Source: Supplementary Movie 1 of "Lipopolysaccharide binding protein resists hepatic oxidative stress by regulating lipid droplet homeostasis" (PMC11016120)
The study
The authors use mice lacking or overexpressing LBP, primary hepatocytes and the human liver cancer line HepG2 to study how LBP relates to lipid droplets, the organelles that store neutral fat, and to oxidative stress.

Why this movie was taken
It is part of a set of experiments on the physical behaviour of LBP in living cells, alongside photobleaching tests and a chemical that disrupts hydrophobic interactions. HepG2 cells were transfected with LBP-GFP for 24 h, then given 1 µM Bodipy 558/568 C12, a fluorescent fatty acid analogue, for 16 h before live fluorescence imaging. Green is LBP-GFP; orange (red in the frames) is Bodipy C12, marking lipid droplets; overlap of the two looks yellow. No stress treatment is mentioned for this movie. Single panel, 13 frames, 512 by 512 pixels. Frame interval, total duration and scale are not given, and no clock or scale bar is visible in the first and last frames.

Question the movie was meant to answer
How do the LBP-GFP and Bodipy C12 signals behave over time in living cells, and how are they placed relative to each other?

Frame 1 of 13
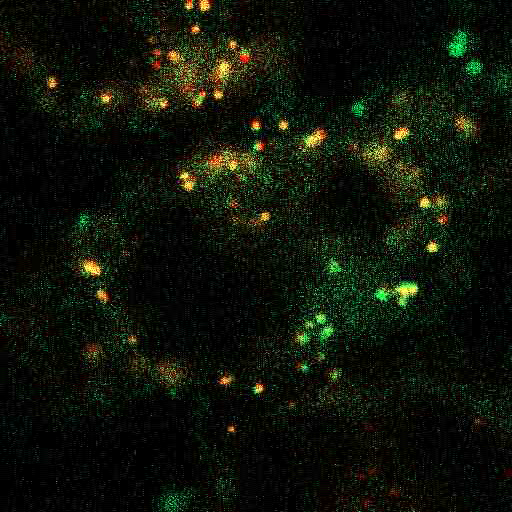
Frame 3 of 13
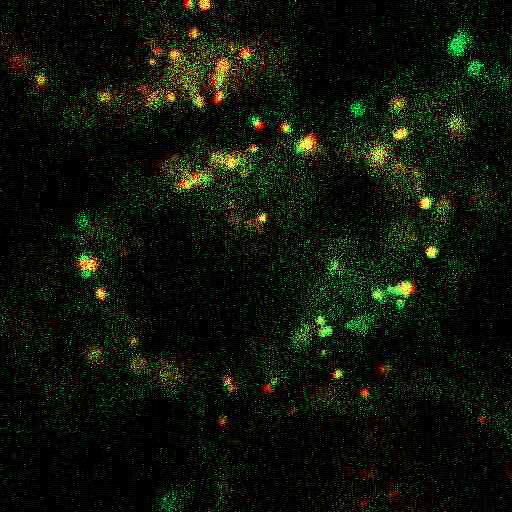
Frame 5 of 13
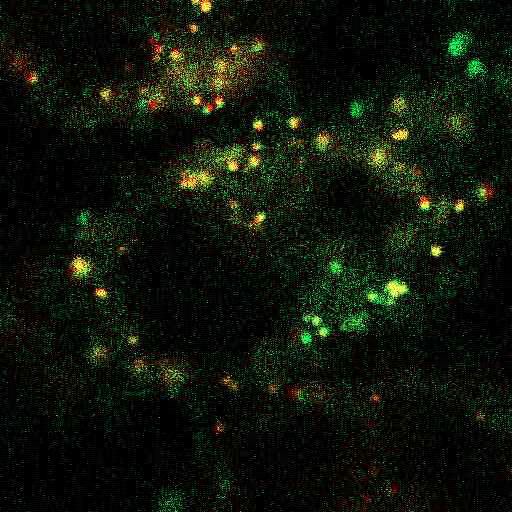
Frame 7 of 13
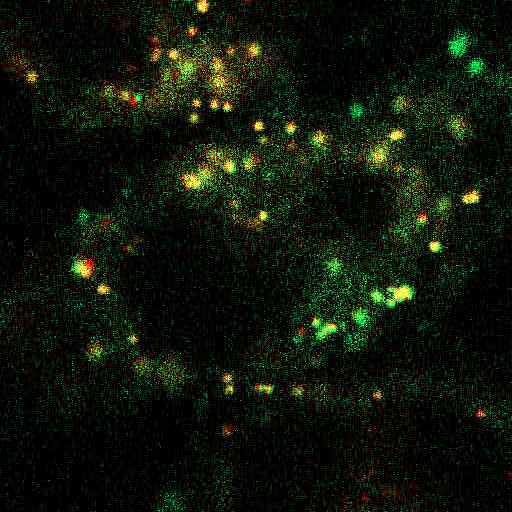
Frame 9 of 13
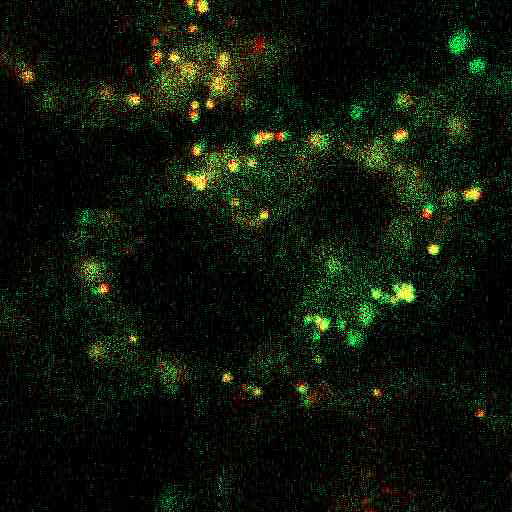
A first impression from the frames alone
A fixed, Bodipy-rich arc carries a dual-labelled droplet at one end and a small punctum at the other. In every close-up a thin curved band holds Bodipy C12 with much less LBP. It ends in a compact punctum with both markers, and a fainter Bodipy-leaning punctum sits at the other end. The arrangement keeps its place and shape while other droplets shuffle, and the notes do not mention it. Droplets are known to form from and stay attached to ER, and to contact mitochondria and lysosomes, so the arc could be an ER sheet or tubule, a mitochondrion, or the rim of a vacuole with droplets on it. If the fatty acid runs along a membrane while LBP concentrates at the droplet, this would be a local view of where LBP joins lipid. The arc's identity is inference.

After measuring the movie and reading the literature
A lasting arc, possibly clustered fat droplets
In one live liver-cancer cell a short curved patch of labelled fat stays in place beside a bright droplet in all 13 frames, but it carries the protein LBP too, at proportions within the range of other spots in the cell, and nothing in the movie shows that it is a membrane feeding fat to the droplet.

What cannot be tested comes first: there is one arc, in one cell, in the paper's only movie, with no z-stack, organelle marker or bleaching of this structure. Its identity and any transport along it are therefore untested.

Liver cells store fat in droplets that arise from the endoplasmic reticulum (established knowledge). The first reader saw a curved band of fluorescent fatty acid with little LBP, ending in a droplet rich in both, and suggested a membrane along which fat runs to where LBP joins it.

The band is real: present in 13 of 13 frames in both colours and not made by drift. Its shape repeats well, though not beyond other still regions.

The LBP deficit is only partly there. The LBP/Bodipy ratio is 0.73 in the right part, 0.87 in the left and 0.95 in the droplet; only the right part differs significantly among the arc's segments, in 10 of 13 frames, mainly early, and the value shifts with background choice. The droplet core is partly saturated. Measured identically, 13 of 57 other still spots are as red or redder than the right part, and 4 of 23 comparable spots in the main cell. Against my reading, in frames 1-6 only 1 of those 23 was as red, and the comparable spots are greener on the whole, median 1.03.

The upper-left spot is separated by a deep dip with weak residual signal, so attachment is not shown. Three round blobs describe the band better than a smooth ridge, and the test picked the right model in synthetic controls; but two blobs only tie with a ridge of equal complexity.

Averaging reveals a faint thin rim continuing from the droplet, in 13 of 13 frames and unmatched by 547 shifted controls. It leans to LBP (1.60, interval 1.29-1.99), the arc to Bodipy (0.74, 0.63-0.86). A membrane boundary is likely there (inference), but the arc is not merely its brighter part.

My best reading (about 55%) is a few unresolved droplets beside a focused one. An ER cisterna remains possible (about 28%): Bodipy C12 labels ER and ER-droplet connections are known for GPAT4.

The paper uses this movie only to say LBP puncta move. None of the figures opened points out the arc, though Supplementary Fig. 6b shows still LBP-GFP bands in another cell without comment. A z-stack with an ER marker would settle it. Interest is low.

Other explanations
1. Perinuclear ER sheet or tubule holding Bodipy C12 next to a droplet: about 28%. FOR: a faint rim continues the arc's line from the droplet, above both flanks in 13 of 13 frames in both channels; none of 547 shifted copies of the contour in similarly bright areas matched it in both channels or reached 13/13; Bodipy C12 labels ER and droplets in yeast and was tracked in U2OS (PMC6667493); Supplementary Fig. 6b shows still, curved LBP-GFP bands beside the large pale area of another cell. AGAINST: the rim leans to LBP (green/red 1.60, 95% interval 1.29-1.99) while the arc measured the same way leans to Bodipy (0.74, 0.63-0.86), so the arc is not just a brighter stretch of the rim; three blobs beat a smooth ridge. The rim was picked by eye and its identity is inferred.
2. Mitochondrion, or lysosome/vacuole rim with droplets on it: about 13%. FOR: curved shape. AGAINST: no closed ring seen and LBP-GFP follows Bodipy along the arc. No marker, so untested.
3. Noise, compression or drift: under 4%. AGAINST: 13 of 13 frames, two channels, drift 1.6 px or less. Droplet saturation, rising green and background choice do affect the SIZE of the apparent LBP deficit.

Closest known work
Nearest opened: PMC11016120 (source; keyword passages and figures): LBP with Bodipy C12 on droplets, ER/droplet shuttling of LBP, and still LBP-GFP bands visible but uncommented in Supplementary Fig. 6b. Left as new: only one unlabelled arc with a moderate, mostly early LBP deficit in part of its length. PMC6667493 (opened, keyword passages): Bodipy C12 in ER and droplets, diffusing along ER and immobile in droplets, yeast plus U2OS; no LBP. PMC9481466 (opened, keyword passages): GPAT4 reaching droplets through apparent ER-droplet connections, live Drosophila cells with markers and genetics; not LBP. Seen only as search results: PMC13278972, PMC3913038, PMC6349838. Checks returned no paper but the source on intracellular LBP at droplets.

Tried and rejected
Colour-table crosstalk: rejected. Stage drift: rejected. Noise: rejected, 13/13 frames. Link to the upper-left punctum: not shown, deep dip with weak residual red. Smooth ridge: beaten by three blobs, tied with two. Arc as a brighter stretch of the rim: disfavoured, non-overlapping ratio intervals. 'Arc is no redder than any droplet': narrowed, since it holds for the time mean but frames 1-6 of the right arc are near the extreme. Spot ratios in a check include noise maxima and are used only for trend. Some reference blobs may be non-droplets, e.g. (265, 334) at ratio 2.3; one at (187, 440) had no signal.

